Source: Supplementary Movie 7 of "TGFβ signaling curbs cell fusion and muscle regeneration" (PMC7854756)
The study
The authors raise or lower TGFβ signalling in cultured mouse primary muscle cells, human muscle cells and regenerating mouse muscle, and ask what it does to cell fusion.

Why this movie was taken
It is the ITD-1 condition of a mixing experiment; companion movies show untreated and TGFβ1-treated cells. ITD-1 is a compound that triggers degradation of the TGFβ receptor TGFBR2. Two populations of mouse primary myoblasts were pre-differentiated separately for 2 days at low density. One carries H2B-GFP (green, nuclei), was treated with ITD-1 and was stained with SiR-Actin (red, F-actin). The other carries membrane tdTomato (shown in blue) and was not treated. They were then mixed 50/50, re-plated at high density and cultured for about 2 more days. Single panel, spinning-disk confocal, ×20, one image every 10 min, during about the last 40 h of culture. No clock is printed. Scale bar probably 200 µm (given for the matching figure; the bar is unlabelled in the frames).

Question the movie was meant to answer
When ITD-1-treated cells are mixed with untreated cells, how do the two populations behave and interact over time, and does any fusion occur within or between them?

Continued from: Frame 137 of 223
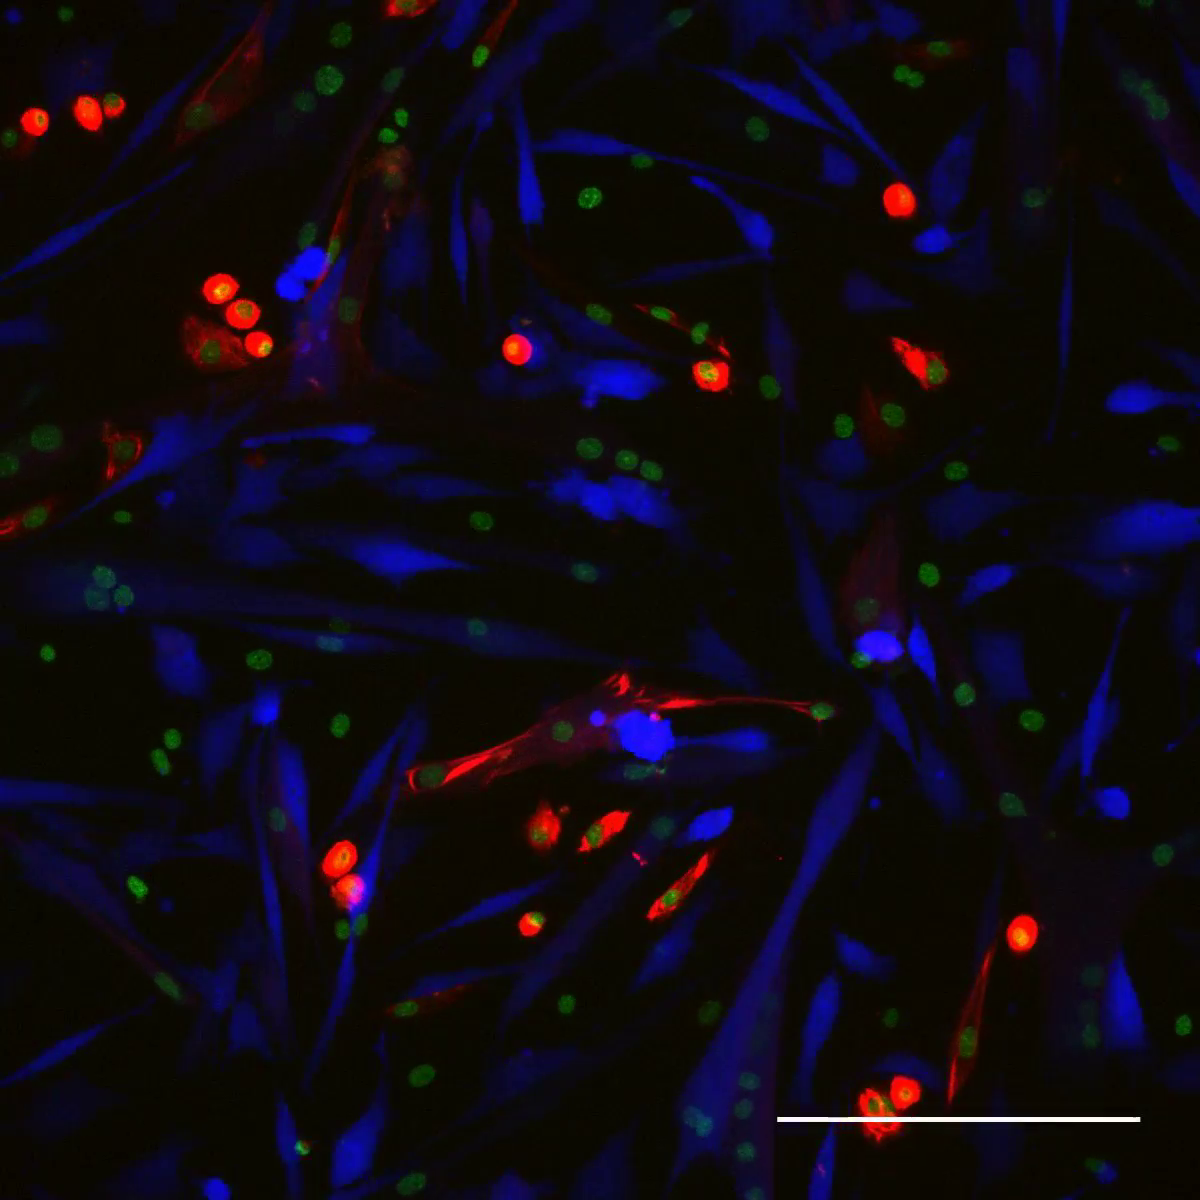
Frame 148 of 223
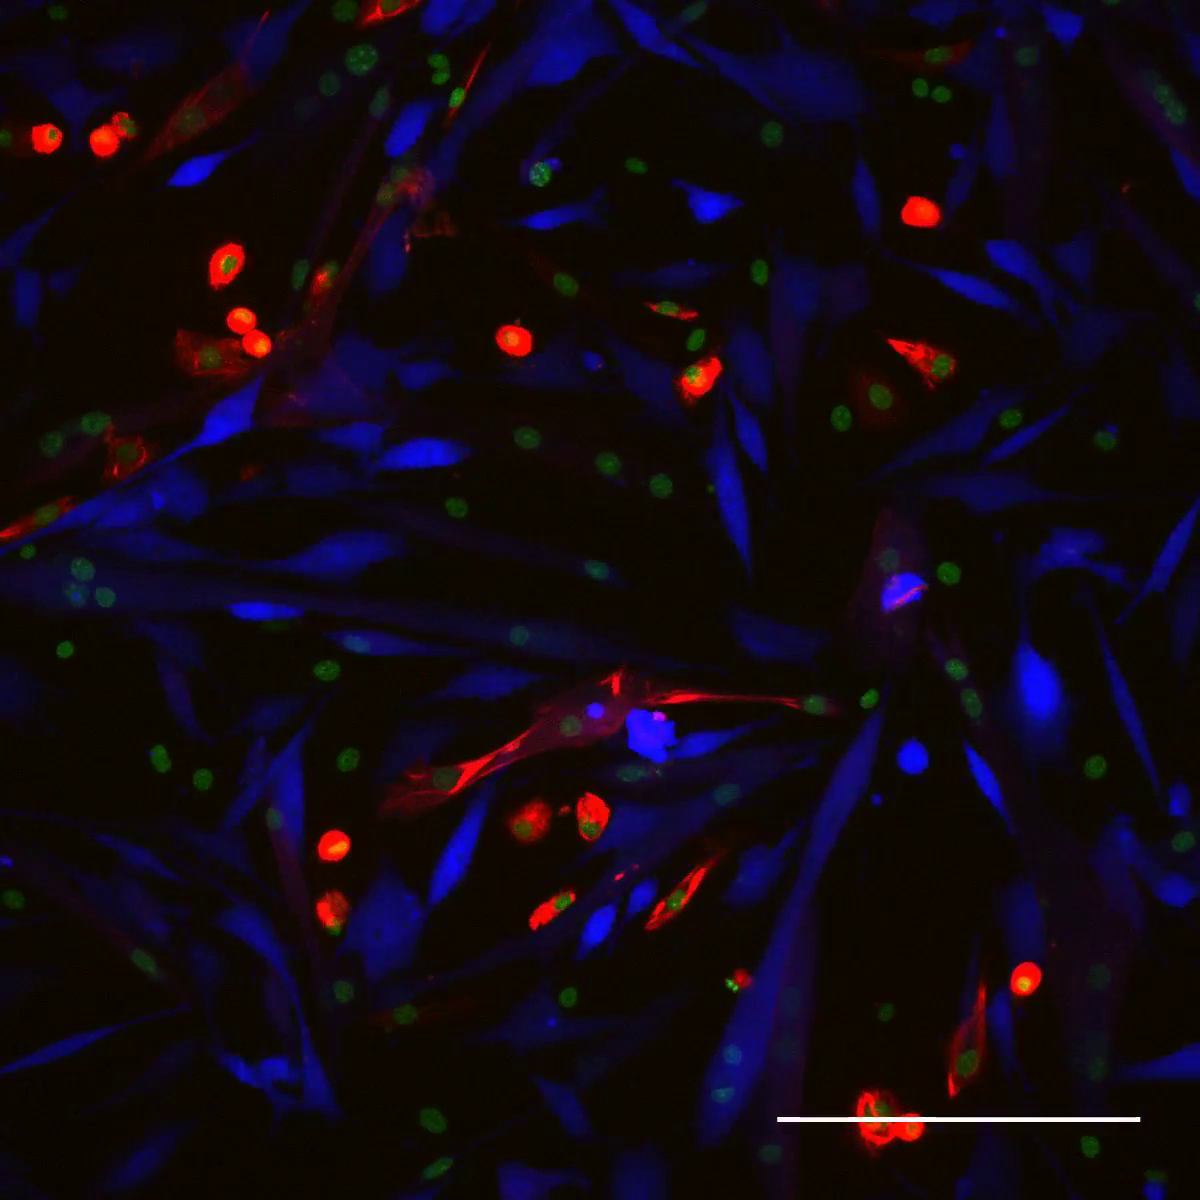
Nuclei are probably still being moved within the long right-hand tube. Near its middle, one GFP nucleus travels roughly 60 µm up the tube's axis in under two hours and closes on another that barely moves, which fits directed transport through shared cytoplasm better than random crawling.

Beside its upper end, a tdTomato cell has climbed about 30 µm onto the weakly stained treated cell. A SiR-Actin bundle then appears across it and persists for nearly an hour, while its own tdTomato stays sharply bounded. Actin-rich contacts precede fusion in other myoblasts, but engulfment or tight adhesion would look similar, and that cell has not visibly merged. The weakly stained cell itself nonetheless gains faint, diffuse tdTomato, so it may have fused with another untreated partner.

At the lower edge, the bright tdTomato cell keeps two GFP nuclei while the file of nuclei stays in the fainter tube beside it, favouring two separate mixed cells.

The double-labelled treated cell at lower left loses its tdTomato again, so that was overlap. Near the lower tube, a treated cell shows fragmented GFP, suggesting death.

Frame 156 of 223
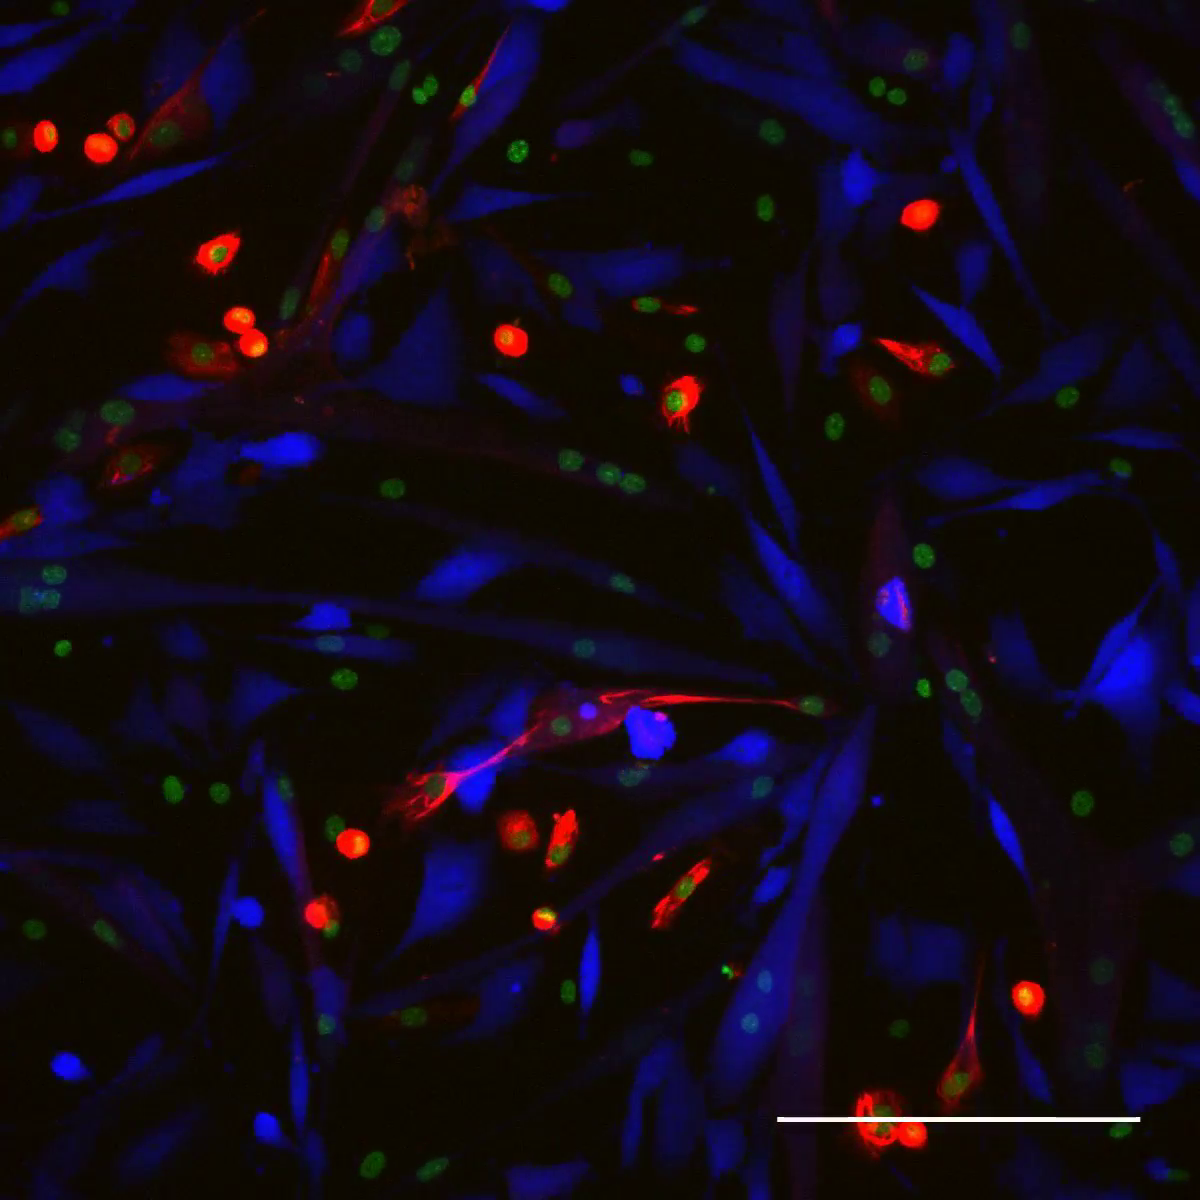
Nuclei in the shared myotubes are probably still being repositioned. In the faint double-labelled tube above the central cable, three GFP nuclei that spanned about 75 µm draw together to about 35 µm, the outer two closing on the middle one. In the broad left tube, one GFP nucleus travels nearly 40 µm along the axis while a group shifts the opposite way. Such opposed movements along one axis fit motor-driven transport in a shared cytoplasm better than drifting whole cells.

At the lower edge, two GFP nuclei advance about 40 µm in step as the bright tdTomato cell's rear end retracts. This strengthens the mixed-fusion case for that cell.

Contact alone still fails: an untreated cell crosses the central actin cable but keeps its own outline, so their mixed signal is overlap. The tdTomato cell lying on the weakly stained treated cell stays sharply bounded as its actin bundle shrinks, weakening that fusion candidate. Below the cable, a treated cell contracts into a small ball with condensed GFP, possibly dying.

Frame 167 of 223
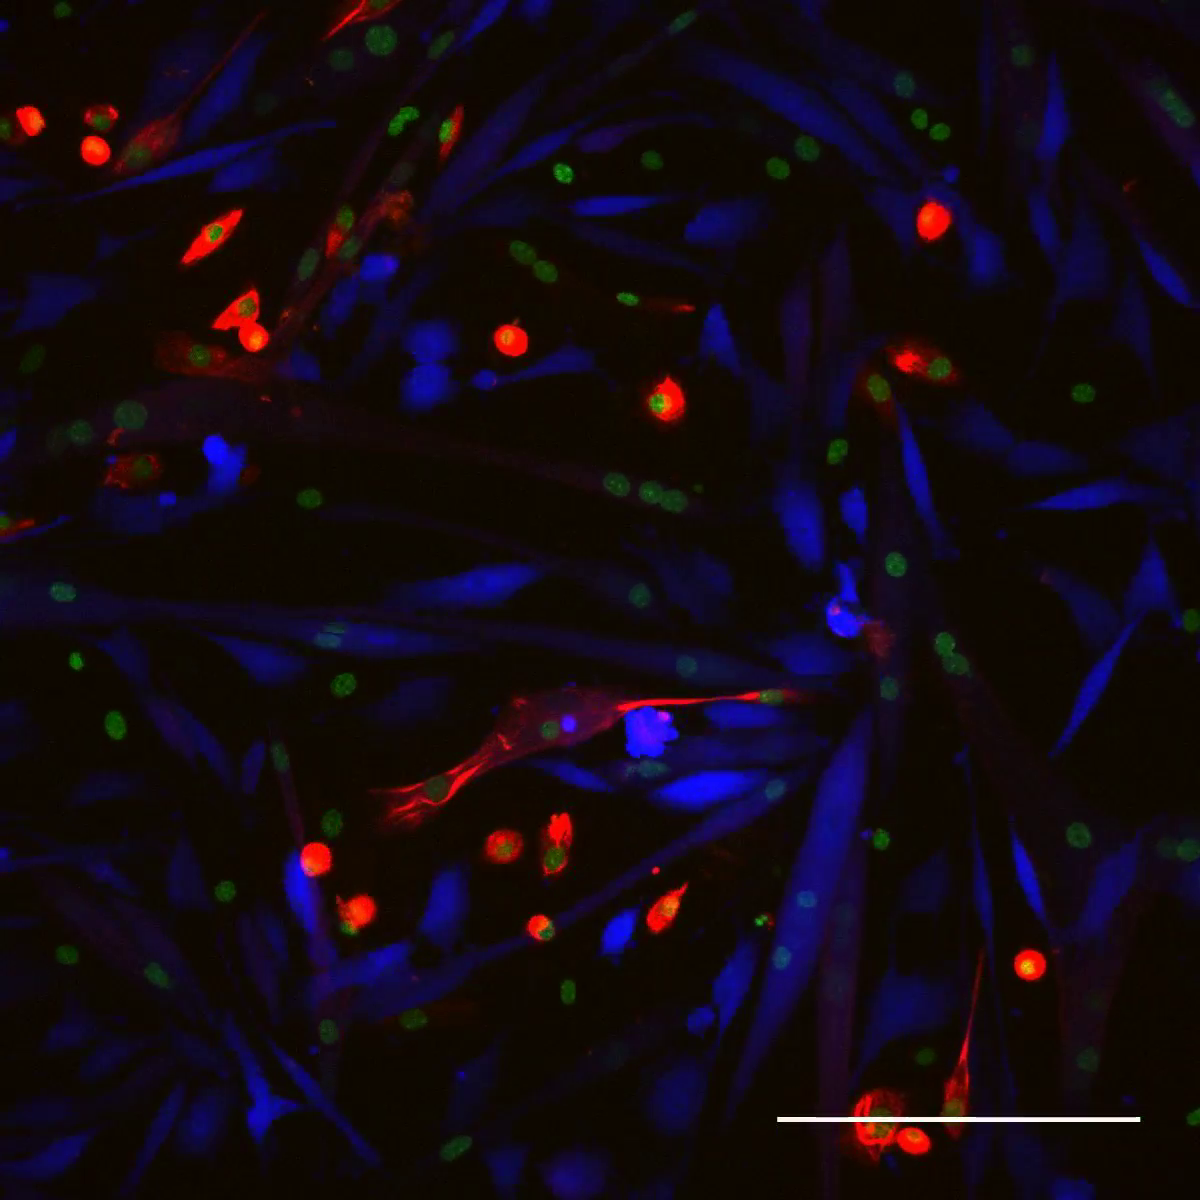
A new shared myotube is probably forming beside the long right-hand tube. The weakly stained treated cell lengthens from about 100 to 200 µm into a slim vertical tube, keeps faint tdTomato along its length as its SiR-Actin fades, and a GFP nucleus that had lain at its edge now sits inside. The tdTomato cell riding on it pulls off with its own membrane signal, leaving an actin-stained patch behind, so that cell was not the partner. The untreated cell crossing the central cable also leaves intact, confirming overlap.

Some untreated cells are probably still dividing, so the culture has not fully exited the cell cycle. Near the upper left, a broad triangular tdTomato cell rounds up, then two touching cells occupy its place within about 20 minutes; a nearby cell does the same. This is best explained by mitosis, though fragmentation could mimic it. Cycling cells are usually not fusion-competent, which may explain some failed contacts. The spindle I described as retracting into spheres may likewise have been dividing.

Nuclei in shared myotubes keep moving: the trio above the central cable shifts about 25 µm along its tube together, while the lower-edge pair advances 40–50 µm with the tdTomato cell's bulk, strengthening incorporation.

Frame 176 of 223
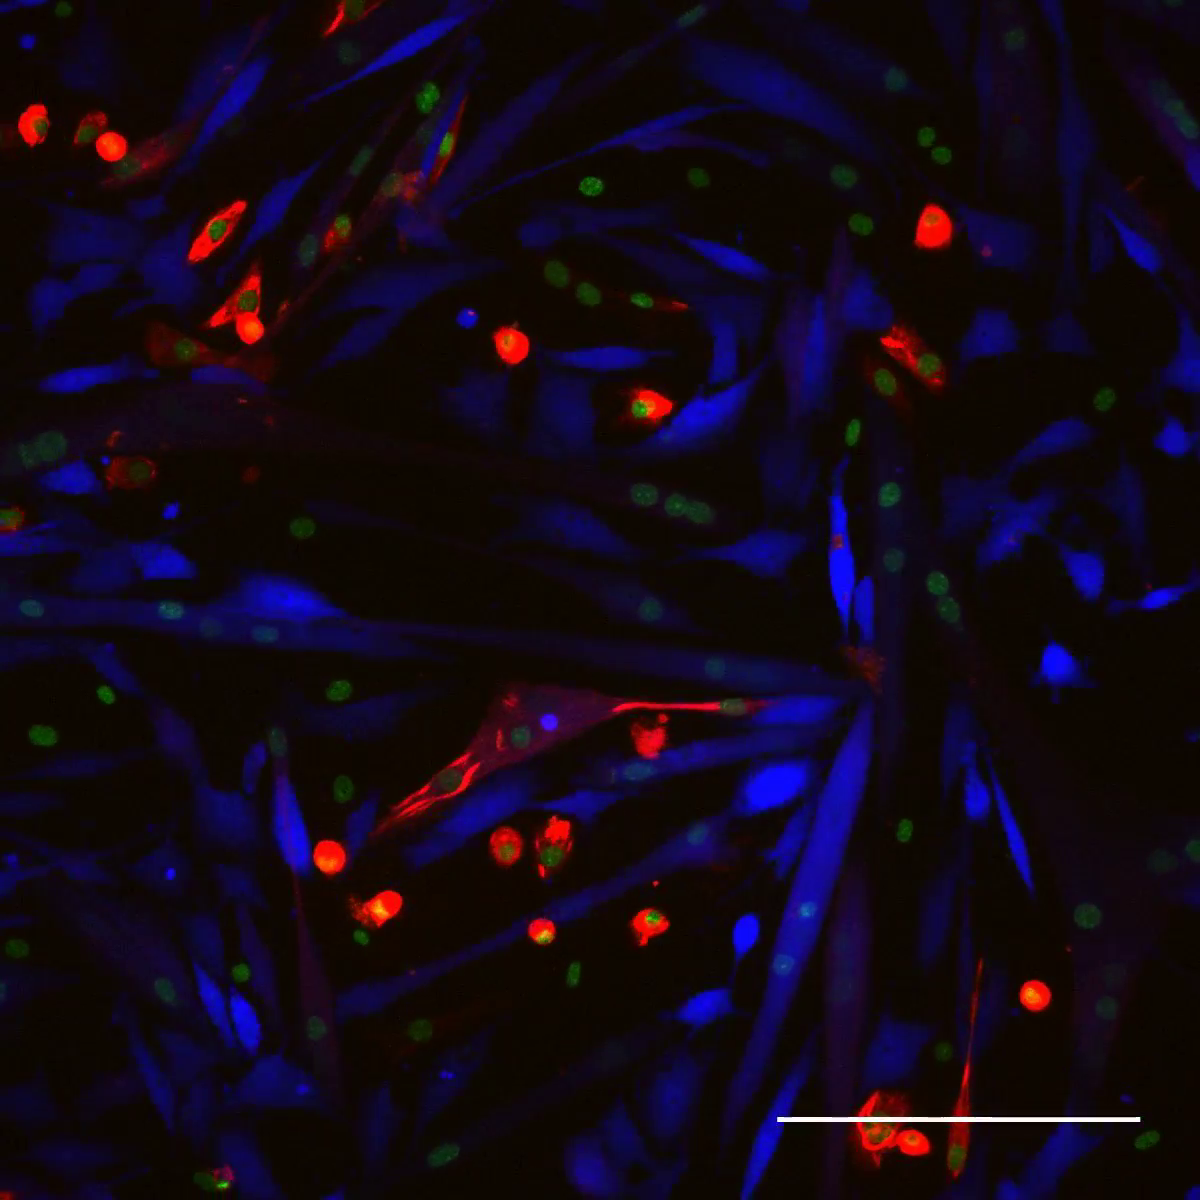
Nuclei in the new vertical tube, beside the long right-hand tube, are probably moving in bursts along its axis. One GFP nucleus barely moves at first, even slipping slightly backward, then travels about 75–80 µm upward within roughly 40 minutes and stops near another nucleus that has itself advanced about 40 µm. About 2 µm per minute with an abrupt start and stop fits motor-driven transport in shared cytoplasm, as known in other myotubes.

An untreated cell beside the central cable probably dies. Its tdTomato body is already knobbly, as if blebbing, and holds some SiR-Actin; within about 10 minutes the tdTomato vanishes and a brighter SiR-Actin remnant without an obvious GFP nucleus is left. Membrane rupture, letting fluor leak out and dye in, would explain this, though an uncovered treated cell could too. Compact actin-bright bodies are therefore not necessarily treated cells.

The tdTomato cell that left the vertical tube rounds, then stretches into a spindle still carrying a SiR-Actin speck, so it is alive, unfused and perhaps holding engulfed material.

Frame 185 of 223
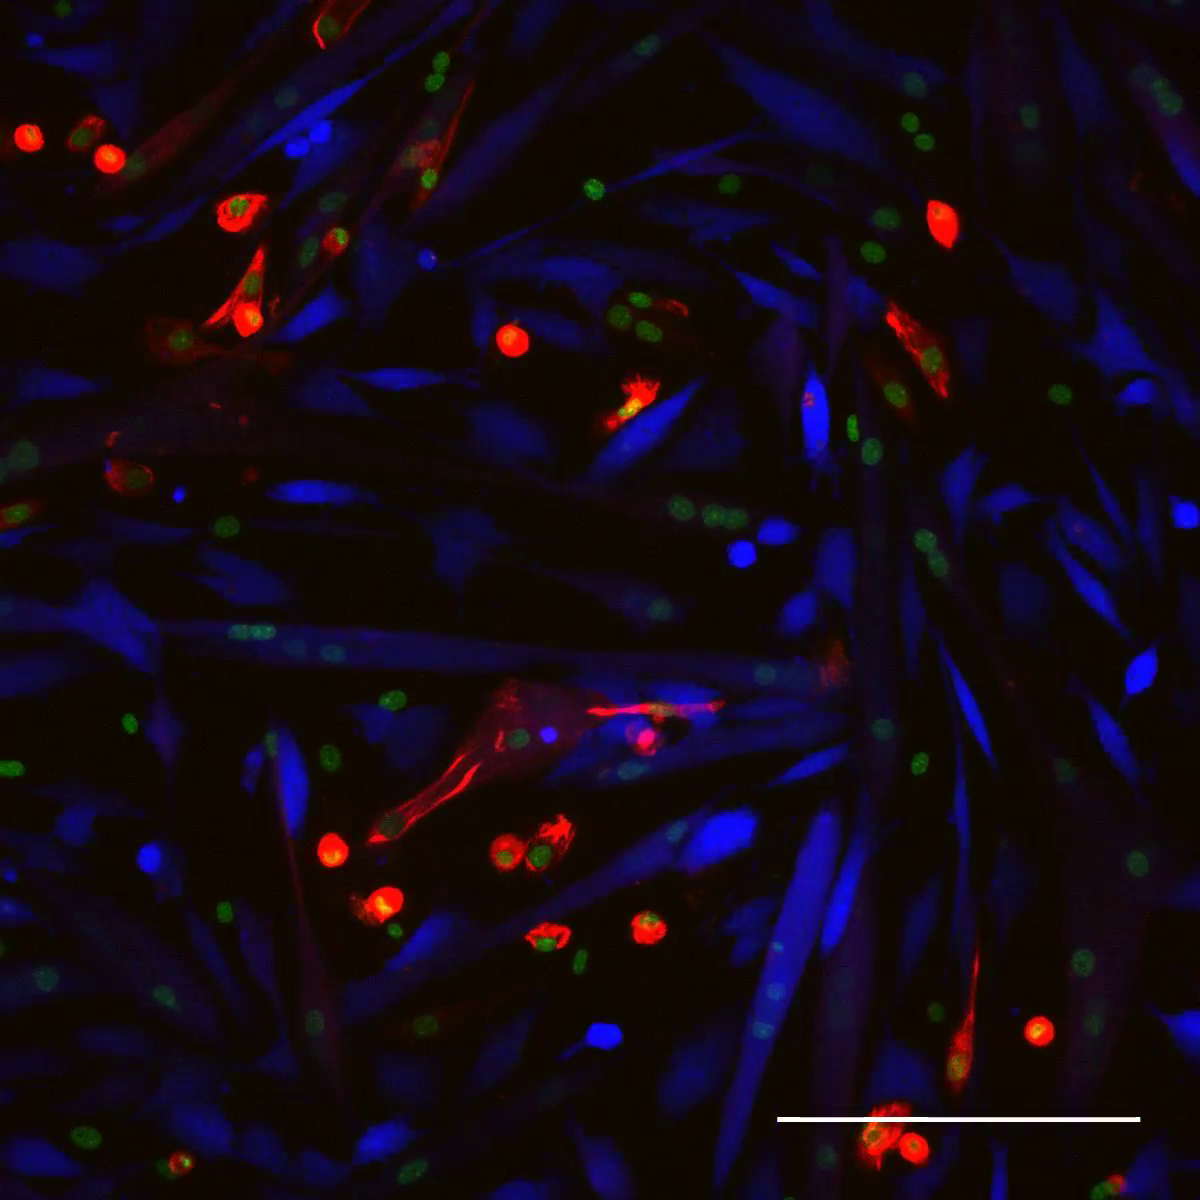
Nuclei in the vertical tube are probably being moved in both directions. The GFP nucleus that sped upward earlier reverses: it separates from its neighbour, covers roughly 70 µm downward in about 20 minutes, slows and stops after some 90 µm, while the neighbour advances about 20 µm the opposite way. Opposed travel along one axis fits switching between opposing microtubule motors in shared cytoplasm. In the broad left tube, GFP nuclei shift 35 µm or more along the axis and crowd together. The bright lower tdTomato cell withdraws its upper end and keeps two GFP nuclei, further supporting mixed fusion; a small, compact GFP speck beside them may be debris from the treated cell that died nearby.

Untreated cells are still dividing: a spindle above the central cable rounds into a sphere and becomes two bodies within about 30 minutes, and another pair follows a sphere in the upper left.

The actin-rich remnant below the cable gains tdTomato as an untreated cell spreads around it, suggesting overlap or engulfment. The speck-bearing tdTomato cell crawls on, unfused.

